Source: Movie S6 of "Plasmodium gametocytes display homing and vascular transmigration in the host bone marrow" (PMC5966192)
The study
The authors use the rodent malaria parasite Plasmodium berghei and intravital microscopy in living, anaesthetised mice to ask where gametocytes (the stages transmitted to mosquitoes, carried inside red blood cells) are found in tissues and how they behave there.

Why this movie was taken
It is one of a set recording how mature gametocytes behave in different tissue compartments. It is bone marrow of a UBC-GFP C57BL/6 mouse, which expresses GFP in all tissues (green); vessel walls can be visible through GFP accumulation. Parasites express mCherry (red). Single panel. Labels: IV, intravascular; P, probably parenchyma (tissue outside vessels), as in the legends of sister movies; this movie's own legend does not define them. The printed clock runs from 0.0 to 39.8 s over 200 frames, about 0.2 s apart. Scale bar 20 µm.

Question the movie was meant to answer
Do mature gametocytes in the bone marrow change position over this period, and if so, where, how fast and in what manner?

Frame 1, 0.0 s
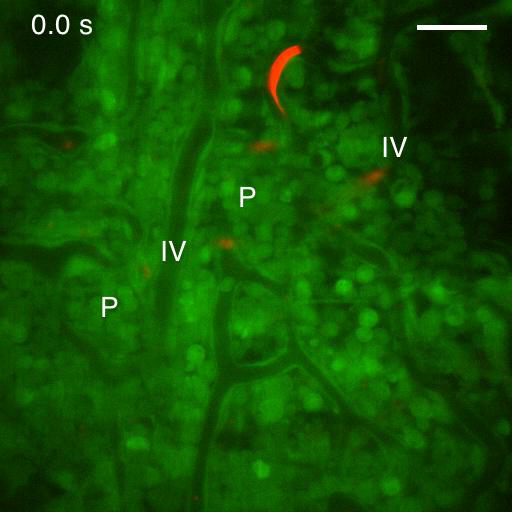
This is living bone marrow, where blood cells are made around a branching network of thin-walled vessels. Nearly all host cells express GFP, so rounded cells, probably haematopoietic, pack the parenchyma. The vessel lumens stay dark because plasma and mature red cells carry little signal, and thin GFP-bright walls line several of these channels, which branch and rejoin below the centre.

Plasmodium berghei gametocytes develop inside red cells and must return to circulating blood for a mosquito to take them up. Other work places developing gametocytes in the marrow parenchyma, which means infected cells would have to cross the vessel wall. The movie asks whether mature ones here move, and whether flow carries them or they shift or deform within tissue.

At the start, one strongly mCherry-positive parasite lies among parenchymal cells, apparently outside any clear lumen, bent into a tapering crescent about 20 µm long beside a rounded host cell. P. berghei gametocytes are usually rounded and much shorter, so this one is probably stretched or squeezed through a narrow space, though a capillary hidden at this depth is possible. Several fainter, blurred parasites, some near vessels, probably sit out of focus. One frame cannot show motion.

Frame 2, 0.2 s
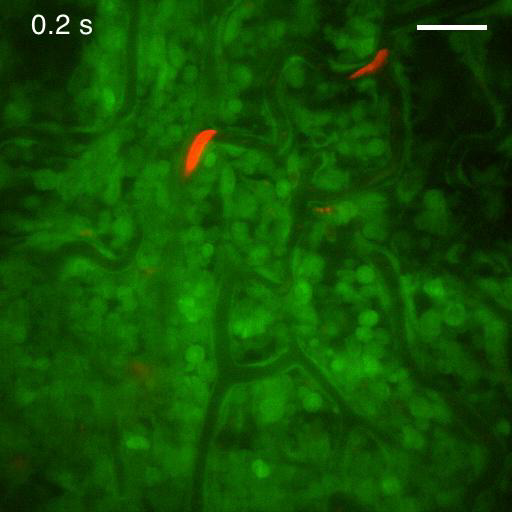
Blood flow is probably carrying the infected red cells through marrow capillaries. Within 0.2 s the long crescent has gone from beside its rounded host cell, and where it lay an empty dark lumen with GFP-positive walls now curves around that cell. This corrects the earlier reading: the crescent was most likely inside a narrow capillary, not in the parenchyma.

A strongly mCherry-positive parasite now lies where a side channel from that capillary meets the wider vessel. If it were the same cell it would have travelled about 50 µm along the lumen, about 250 µm/s, far too fast for crawling. Flow could equally have swept that cell out of view and brought in another, so one interval gives no reliable speed. A second parasite has appeared near another vessel, and most of the fainter ones have gone or been replaced.

The elongated shapes may reflect deformable infected cells moulded by narrow lumens, but fast motion during scanning can stretch a cell in the same way. The upper tissue also changed focal depth, perhaps with breathing, so some appearances may not be movement.

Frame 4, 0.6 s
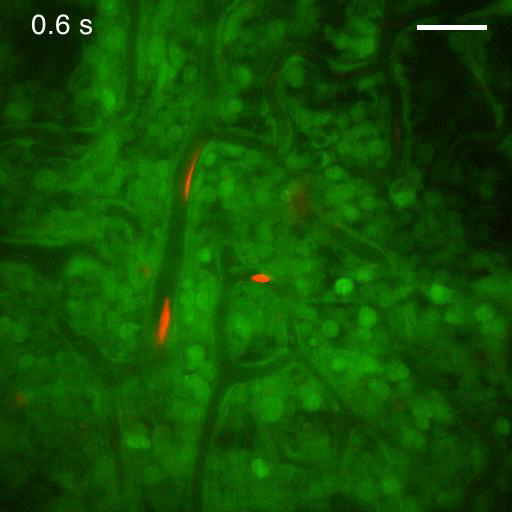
Flow carries several infected red cells along the same route, from the curved capillary through the side channel into the wider vessel. At 0.4 s two small mCherry-positive profiles lay in the capillary and side channel, with a blurred one over the wider vessel; now two longer ones lie inside the wider vessel, about 40 µm apart. Pairing each with its nearest neighbour in the previous frame would give 120-150 µm/s, but that holds only if cells move less than their spacing in 0.2 s. If flow is faster, every frame shows different cells. Repeated use of the same lumens still supports passive transport and strengthens the capillary reading.

The moving parasites look 13-15 µm long, probably stretched by scanning as they flow along the vessel. A compact one about 6 µm long, newly visible, may lie in a connecting channel beside the vessel loop; its motion is unknown.

A few faint spots have barely moved and could be arrested parasites or autofluorescent host cells. The focal plane shifted, revealing more of the wider vessel, so vanished spots need not have travelled.

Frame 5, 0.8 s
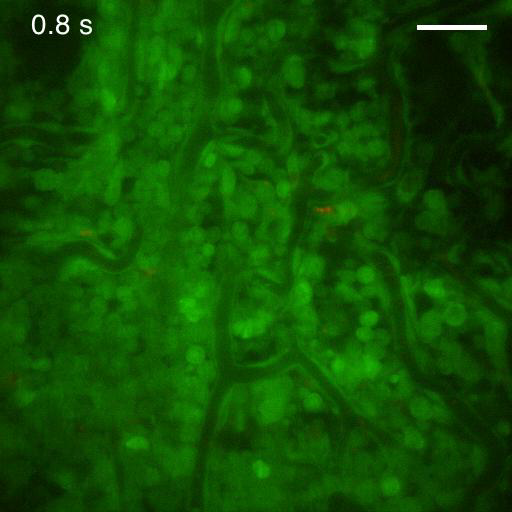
The marrow itself has probably moved, most likely with breathing: at 0.6 s the tissue was displaced, and it has now returned to nearly the depth seen at 0.2-0.4 s. The lower part of the wide vessel that carried the parasites has blurred into surrounding tissue again, while other GFP-lined channels have reappeared on both sides. The vessel loop below has held its place, so the displacement is uneven, perhaps a tilt or deformation of the tissue.

All three strongly mCherry-positive parasites have vanished. Flow could have carried them away, but the wide vessel's lower stretch is also out of focus, so this interval gives no speed. The compact one in the possible connecting channel could likewise have left or gone out of focus, so it cannot be called arrested.

A weak, broken mCherry streak about 5 µm long lies beside a rounded host cell. It was already there at 0.2 and 0.4 s and was hidden only while the tissue was displaced, so it stays with the tissue while the bright parasites do not. The faint spot beside the wide vessel has shifted only about 1 µm, consistent with an arrested parasite or an autofluorescent cell.

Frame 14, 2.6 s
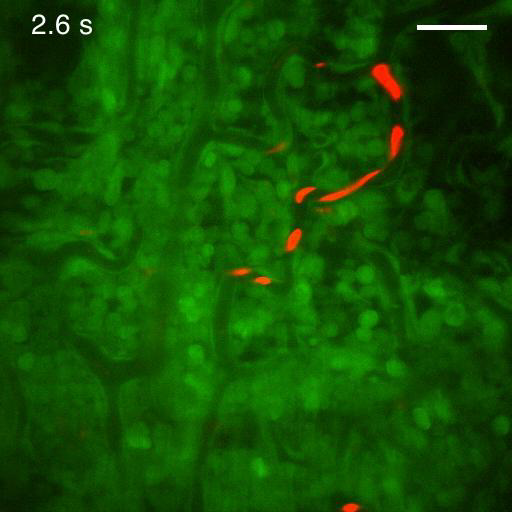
Blood flow carries infected red cells along a second route, and much faster than nearest-neighbour pairing suggested. At 1.2 s three mCherry-positive profiles lay in the curved capillary, and at 1.4 s the field held none. Now seven string along a sister vessel that leaves the same feeding vessel, arcs outside the curved capillary, passes the weak, broken streak and runs toward the lower loop. These lumens stayed in focus, so this is real arrival.

Seven profiles are probably fewer cells. The frame is scanned line by line, so a cell descending fast enough keeps meeting the scan line and is recorded several times. The three profiles at 1.2 s fit one cell at about 1.5 mm/s; these seven fit two cells about 10 µm apart at about 1.3 mm/s, if one scan takes the full 0.2 s. Other work measured about 2 mm/s in marrow arterioles roughly 6 µm wide and 0.2 mm/s in sinusoids [PMC7156750], so these lumens, about 4-5 µm wide, carry arteriole-like flow. The 20 µm ribbon need not be a deformed cell.

Beside this traffic, the weak streak has stayed put, so it is probably an arrested parasite, remnants or autofluorescence. The lower loop has blurred as that tissue shifted again.

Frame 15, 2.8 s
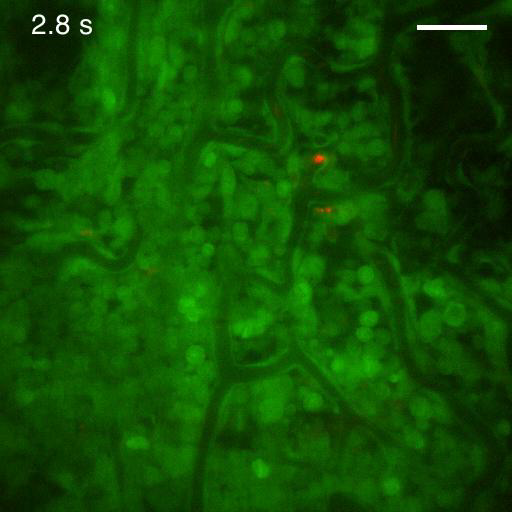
The sister vessel clears as abruptly as it filled, as expected of infected red cells carried by fast blood rather than moving themselves. Within 0.2 s all seven profiles have left. The vessel stays in focus as a dark lumen between GFP-positive walls, so this is real departure. A cell entering at its upstream end would need to cover about 95 µm to leave the visible stretch, at least roughly 450 µm/s, which agrees with transport near 1 mm/s. At that speed a cell crosses the whole field between two frames, so no parasite here can be followed from one frame to the next.

The lower vessel loop is sharp again and also empty. Its repeated return suggests rhythmic tissue movement, probably breathing.

The weak, broken streak sits just outside the emptied lumen, unmoved by the traffic and slightly brighter, probably through better focus. This supports something held in tissue. A compact mCherry-positive spot, about 4 µm across, lies beside a host cell inside the vessels' curve. It could be a parasite in a small side channel that joins the sister vessel there, or one in parenchyma brought into focus.

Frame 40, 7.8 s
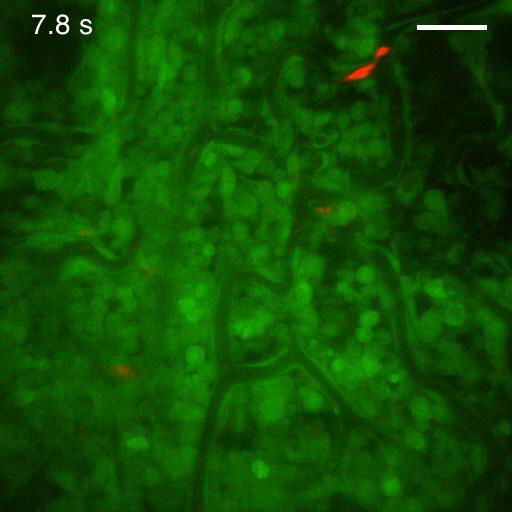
Fast flow keeps delivering infected red cells through the curved capillary. Profiles lay in it or its outlets at 3.0, 3.4, 3.8, 5.2 and 5.4 s, and at 7.6 s a ribbon over 30 µm long ran from the side channel down the wide vessel. Between these the lumens were often clear while their walls stayed sharp. The three profiles at 3.0 s recur in almost the same places at 3.8 s. That fits single cells each caught three times by the advancing scan line, at about 1.3 mm/s, better than two identical trains of parasites.

Now one strongly mCherry-positive profile, about 17 µm long, spans a bend where the feeding vessel enters the curved capillary. Its two lobes joined by a thin neck also fit one fast cell recorded twice around the bend, so squeezing through a narrow point is not needed to explain it.

The compact spot inside the vessels' curve had gone by 3.0 s. A small spot appeared almost there at 7.0 s and is now gone, favouring repeated passage through a small side channel over a parasite held in parenchyma.

The weak, broken streak and two other faint spots stayed put for five seconds despite this traffic, so they are either arrested or autofluorescent.

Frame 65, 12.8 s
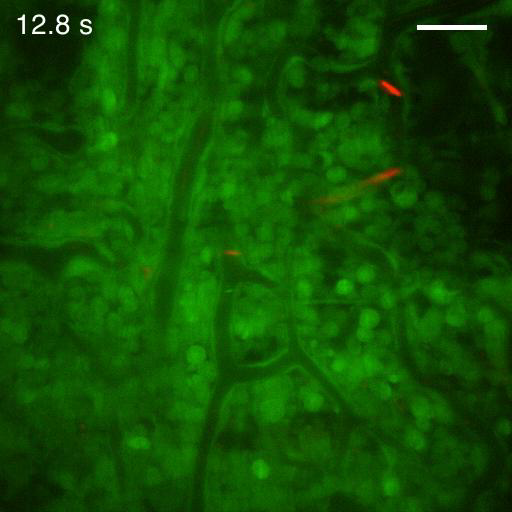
Fast flow keeps delivering infected red cells through both routes from the feeding vessel. At 8.6 s one compact mCherry-positive parasite lay in the vessel leaving the lower loop, and another in the side channel that joins the sister vessel. A parasite lay about 3 µm from that second place at 9.4 s, but none was bright there at 8.8 or 9.2 s, so they were probably separate cells. At 9.8 s profiles in the curved capillary and wide vessel lined up as one cell recorded repeatedly, and a ribbon ran down the wide vessel at 10.8 s. At 12.2 s long streaks filled the feeding and sister vessels and had gone by 12.4 s.

The profiles are compact, 4-5 µm, in some stretches and drawn out in others, which supports rounded gametocytes that scanning stretches according to speed and direction. The curved capillary looked clear at 11.2 and 12.0 s. Now a parasite about 7 µm long lies in the sister vessel's upstream limb, and a 27 µm streak follows its course toward the weak, broken streak. A third lies at the top of the lower loop.

The weak streak held its place until 12.6 s. Its absence now coincides with a focus shift there, so it need not have left.

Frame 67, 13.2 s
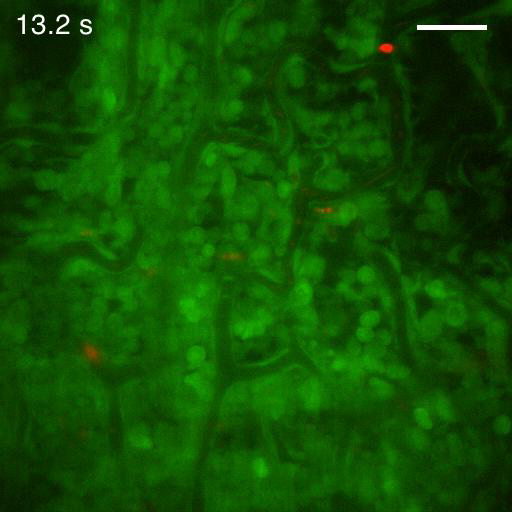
Infected red cells sweep through the sister vessel and clear it within 0.4 s. At 13.0 s a smooth mCherry band, over 30 µm long, lined its outer bend, with fainter signal behind it and a separate streak in the feeding vessel; now the lumen is empty while its walls are sharp. A red cell is too small to fill such a length. A cell moving along the vessel at nearly the pace of the scan line would be drawn out like this, so the band is probably one or a few fast cells, and it says little about how far a gametocyte can deform.

One compact parasite, 4-5 µm long, lies where the feeding vessel divides into the curved capillary and sister vessel. It is probably a new arrival, since flow at the speeds estimated here would carry any cell from the previous frame out of the field; its roundness does not show that it has slowed.

The weak, broken streak has reappeared beside its host cell, confirming that it only left focus. Signals at the top of the lower loop at 12.8, 13.0 and 13.2 s lie within about 3 µm, which could be one slowed parasite or successive ones; the latest is blurred.

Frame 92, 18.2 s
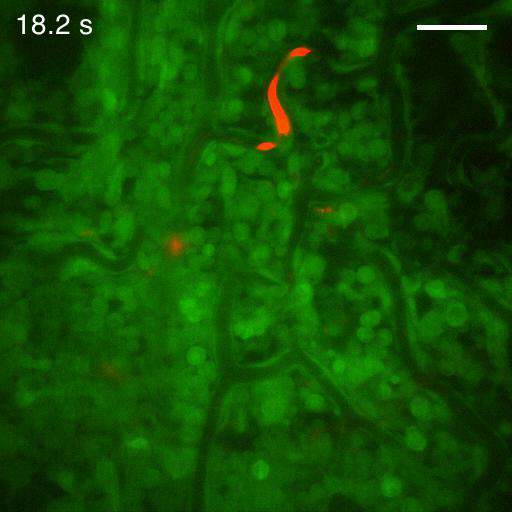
Infected red cells keep arriving through both routes, without a real lull. The sister vessel carried profiles at 14.4, 15.0, 15.4 and 16.4 s, and the curved capillary at 15.2, 16.4, 16.8, 17.2 and 17.6 s, before the field cleared at 17.8-18.0 s. Now an mCherry ribbon nearly 30 µm long fills the capillary, with a 6 µm profile just ahead toward the wide vessel. The lumen was empty 0.2 s earlier, and all parts fit one cell moving at about 1.2 mm/s close to the scan line's pace.

The weak, broken streak did not move, so nearby flow does not displace it. The parasite atop the lower loop was not lodged: the place was empty at 13.4 and 13.8 s and occupied again at 13.6 and 14.0-14.2 s, so successive cells probably passed.

A bending vessel on the other side of the wide vessel has behaved differently. Its lumen and walls have been visible since the start, yet no bright parasite has entered it. Faint signal inside crept outward about 20 µm in 18 s, speeding from roughly 0.2 to 2 µm/s, so its contents were probably nearly stagnant, as behind a blockage. A blurred parasite over the wide vessel is new, its motion unknown.

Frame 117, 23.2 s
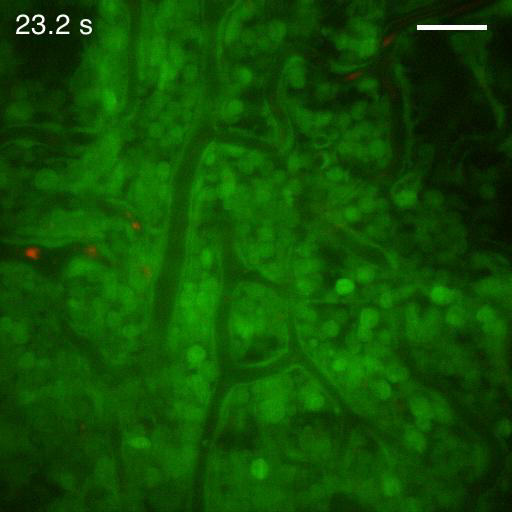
Flow opens up in the bending vessel as a host cell passes through it. From 18.4 to 19.2 s a GFP-bright cell about 9 µm long, probably a leukocyte, fills the lumen and slides about 25 µm outward, away from the wide vessel. It slows for about 0.6 s from 19.4 s farther out, then leaves by 20.4 s. Nothing bright and mCherry-positive had passed in the first 18 s, but parasites follow within a second: one lies there at 20.2 s, others at 20.8, 21.0, 21.2, 21.4, 21.6 and 22.0 s. The leukocyte had probably plugged this vessel, and its escape restored red-cell flow, although the plug itself was not seen. Successive parasites lie at unrelated places along the lumen, so they are separate cells and give no speed.

The curved capillary's ribbon was gone by 18.4 s, and more profiles crossed it at 19.2, 20.0, 21.8, 22.0 and 22.6 s, so this route kept flowing. Sister-vessel profiles at 21.2 s fit one cell recorded four times.

The weak, broken streak disappears whenever the tissue shifts and the wide vessel sharpens, at 21.6 s and again now, strengthening the case for cyclic, probably respiratory, tissue movement.

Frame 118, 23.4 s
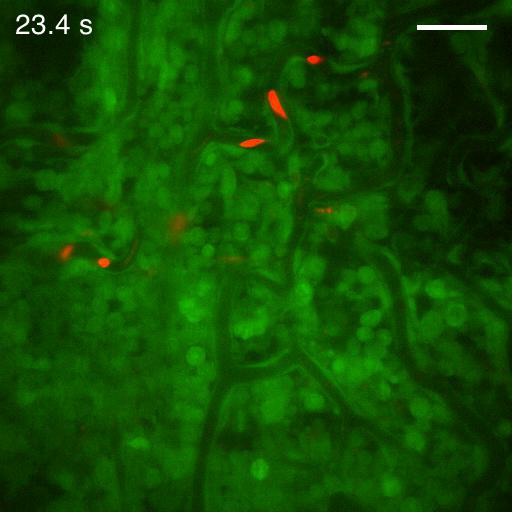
Fast flow brings infected red cells into the curved capillary again. Three strongly mCherry-positive profiles, each 4-9 µm long, now sit about 20 µm apart along the upstream bend, capillary and side channel. They look like a file, but their positions along the lumen rise in exact step with the scan, as expected of one cell recorded three times at about 1.4 mm/s. The two faint profiles in the feeding vessel 0.2 s earlier were probably other cells, because at that speed they would already have left the field. The different outlines fit the same reading: the profile is longest where the capillary descends with the scan and shortest where it runs against it.

In the bending vessel, which opened to traffic about three seconds ago, the parasite at the far position has gone and two brighter ones lie nearer the bend. This vessel now carries a steady supply.

The weak, broken streak reappears unmoved beside its host cell as the wide vessel blurs, again fitting cyclic tissue motion. A diffuse mCherry patch over that vessel is probably an infected cell outside the focal plane.

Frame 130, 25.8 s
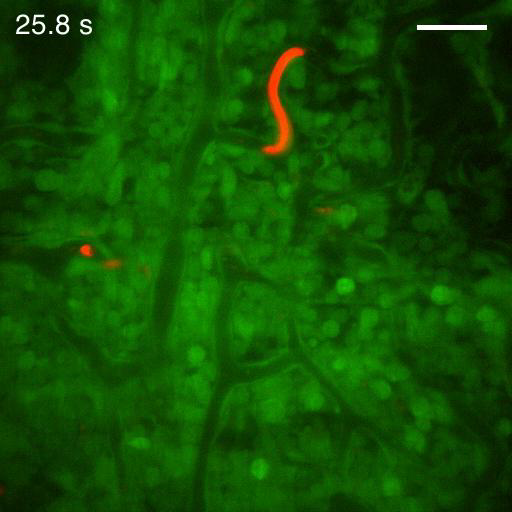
Flow continues through both routes from the feeding vessel. The curved capillary's three profiles had gone by 23.6 s, and weak ones at 23.8 s cleared by 24.0 s. A compact infected cell lay near the junction with the wide vessel at 24.6 s and another at 25.0 s; the place was empty at 24.8 s, so two cells passed and none was held there. At 25.2 s a long mCherry ribbon filled the sister vessel. At 25.4 and 25.6 s a GFP-bright cell, probably a leukocyte, lay in its lower part, first beside the weak, broken streak and then about 26 µm nearer the loop; if it was one cell it moved at about 130 µm/s.

Now a smooth ribbon about 40 µm long, far longer than one red cell, lines the curved capillary. A single cell slowed to about 1.0-1.1 mm/s would keep pace with the scan there and paint just such an even band, so it need not be a packed file.

In the bending vessel parasites came and went. One lay at the same place at 25.4 s and now, but not at 25.6 s, so this is repeated passage rather than a slowdown.

The weak streak remains visible although the wide vessel is sharp, so their focus cycles are not strictly opposed.

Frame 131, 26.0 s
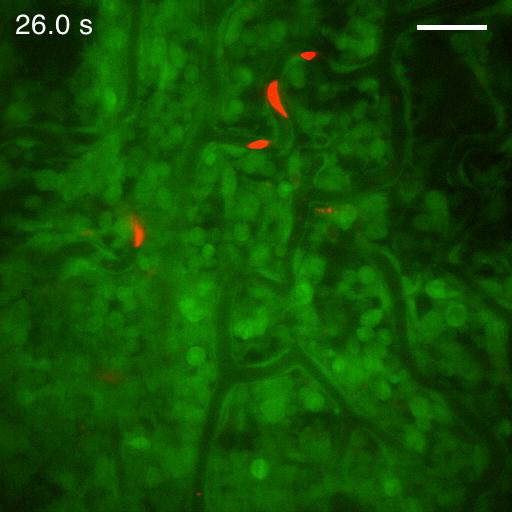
Blood flow turns the capillary over again within 0.2 s: the continuous mCherry ribbon is gone, and three separate profiles now lie at the upstream bend, in the curved limb and in the side channel, 17-20 µm apart. Their places almost repeat those at 23.4 s. A chance file would not keep such spacing, whereas one cell met three times by the advancing scan line would, here at about 1.2 mm/s. A small change in speed could therefore turn a ribbon into three profiles without any change in how many cells travel together. The middle profile, a tapered crescent about 11 µm long, lies where the lumen descends with the scan and is probably stretched by it; the other two, where it runs across or against the scan, measure only 5-7 µm.

In the bending vessel the earlier parasite has gone and another, partly blurred, lies at its curve, so that vessel keeps flowing. The wide vessel has lost focus as tissue shifts, while the weak, broken streak stays put.

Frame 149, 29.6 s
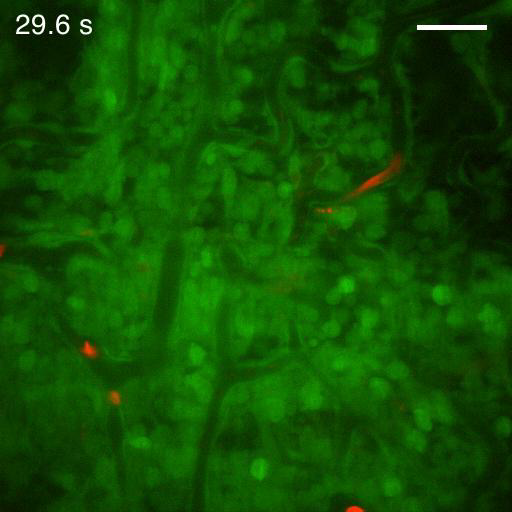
Infected red cells keep passing through every open route. In the curved capillary and its outlets profiles lay at 26.2, 26.4, 26.6, 27.4, 28.0, 28.2 and 29.2 s, with different arrangements or an empty lumen between. The one near its earlier place in the side channel at 26.6 s was a replacement, since the place was empty at 26.4 s. At 27.2 s a smooth mCherry ribbon about 25 µm long rounded the bend into the wide vessel, with a blurred parasite farther along. The triplets at 28.2 and 29.2 s again fit one fast cell recorded repeatedly.

Tissue movement, probably breathing, has since brought the wide vessel's lower stretch and its fork into focus. Two compact parasites, 4-5 µm across, lie in the two arms there. They may have come down the wide vessel, but none was followed. On the other side, a 20 µm streak occupies the sister vessel where it runs toward the weak, broken streak, which remains in place despite this close traffic.

The bending vessel held different profiles at nearly half the frames until 29.0 s and is now almost clear.

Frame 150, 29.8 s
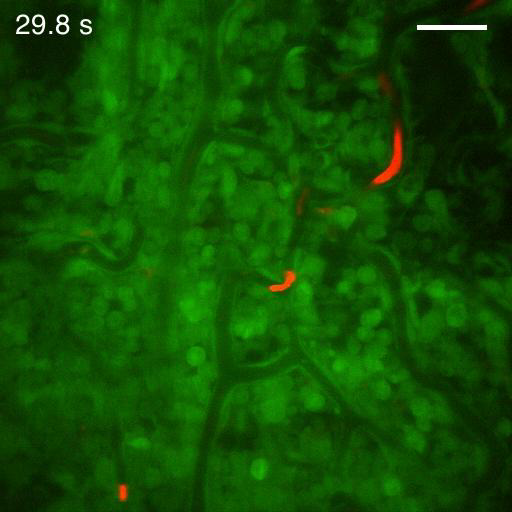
Blood flow is carrying infected red cells through several branches at once, and breathing has probably shifted the tissue again. Below the wide vessel's fork, a compact mCherry-positive parasite now lies about 27 µm farther along the narrow arm. If it is the cell seen there at 29.6 s, it moved at about 115-135 µm/s, much slower than in the curved capillary; it could equally be a new cell. The parasite in the other arm has disappeared as the fork blurred, so it need not have left.

The sister vessel now holds a much brighter bent mCherry band, about 25 µm long, with fainter profiles before and beyond it and a bent one about 10 µm long farther down, near the lower loop. The band and that last profile fit one cell recorded twice at about 1.2 mm/s as it ran from the feeding vessel toward the loop, so they need not be a file. The weak, broken streak remains in place beside this traffic.

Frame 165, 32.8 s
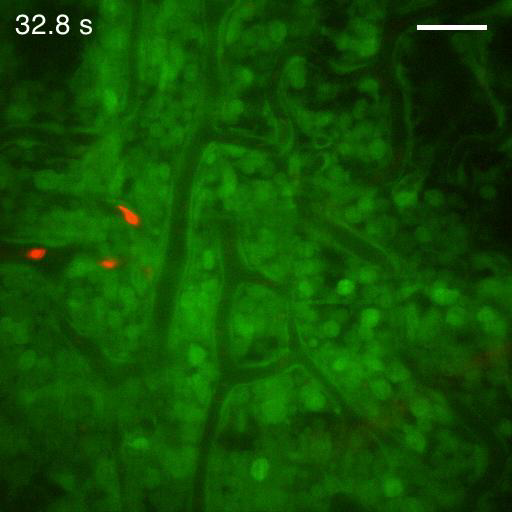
Infected red cells stream through all the open routes, and the frame at 32.6 s holds more of them than any other so far. The sister vessel carried bands or profiles at 30.0, 30.2, 30.8 and 31.0 s and was clear at 30.4, 30.6 and 31.2 s while its lumen stayed visible, so these are real arrivals and departures. The bent profile near the lower loop was absent at 30.0 s and another lay there at 30.2 s, so it was not lodged. A quieter second followed. Then, at 32.6 s, long profiles filled the curved capillary and the sister vessel while a parasite rounded the bending vessel; all had gone or been replaced within 0.2 s.

Now the tissue has shifted, probably with breathing: the wide vessel is sharp, the weak, broken streak has faded from view and another oblique vessel lies near its site. Three parasites, 5-8 µm long, lie along the bending vessel beside the wide vessel, which barely carried any before 20 s, so its traffic has lasted. A faint spot near them persists, fitting an arrested parasite or autofluorescence.

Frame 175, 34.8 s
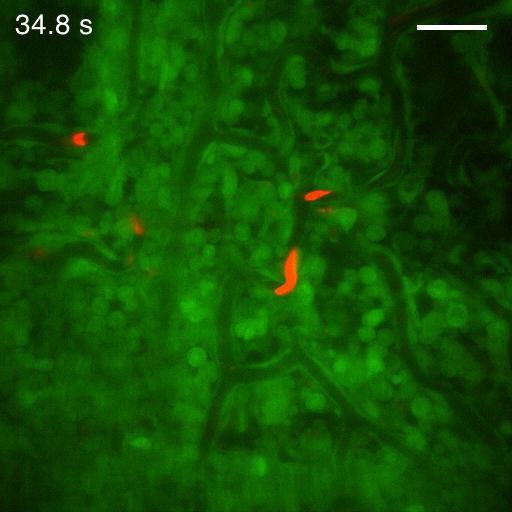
Fast flow fills and clears the curved capillary, then infected red cells appear in the sister vessel from beside the weak, broken streak toward the lower loop. The capillary was empty at 33.2 s, held an mCherry ribbon about 40 µm long at 33.4 s with a small profile just ahead in the side channel, and was clear again by 33.6 s. Like the earlier ribbons, it fits one cell keeping pace with the scan, though several close together are not excluded.

The sister vessel held a small parasite near the streak at 34.2 s, none at 34.4 s and another at 34.6 s, though its lumen stayed visible. Now an 8 µm profile lies close to that spot, with a bent one nearly 20 µm long farther toward the loop; these are new arrivals and could be one cell recorded twice at about 0.9 mm/s.

The streak reappeared by 33.2 s in its old place and has stayed there, still consistent with an arrested parasite, remnants or autofluorescence. The three parasites in the bending vessel left by 33.2 s, when its lumen was visible and empty, so flow there also cleared them. Others passed through it at 34.0, 34.2 and 34.6 s.

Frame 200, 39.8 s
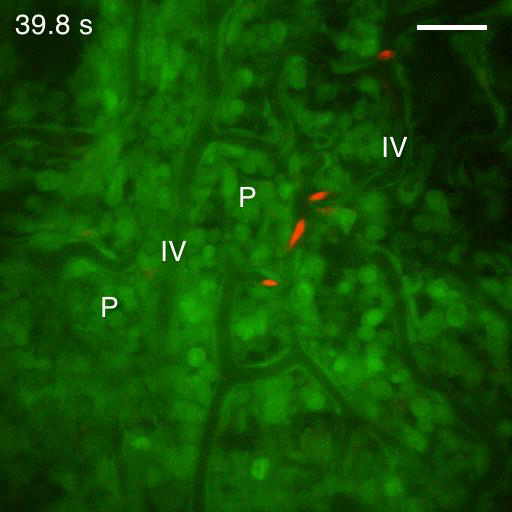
Flow delivers infected red cells through all three routes to the end. A ribbon about 40 µm long filled the sister vessel at 35.2 s, and profiles crossed the curved capillary at 36.4, 37.2, 38.2, 38.6 and 39.6 s. The bent profile near the loop at 34.8 s had gone by 35.0 s and a similar one lay there at 35.6 s, so it was replaced, not stalled. Now three mCherry-positive profiles, 5-9 µm long, lie along the sister vessel 12-16 µm apart, with a fourth at its head. All four fit one cell recorded repeatedly at about 1.0 mm/s, so this is not evidence of a file.

The authors' IV labels mark dark lumens, including the wide and sister vessels, and P the cell-packed tissue, supporting the intravascular reading. Over the whole movie, arrivals in the two main routes show no grouping into pulses beyond chance, and no bright parasite stayed in place between frames more often than chance allows. Parasites were carried passively and fast; none visibly crossed a vessel wall or crawled through parenchyma. The bending vessel alone changed lastingly, from near-stagnant to flowing. The weak streak and two faint spots remain in place, but mCherry alone cannot show whether they are arrested gametocytes.

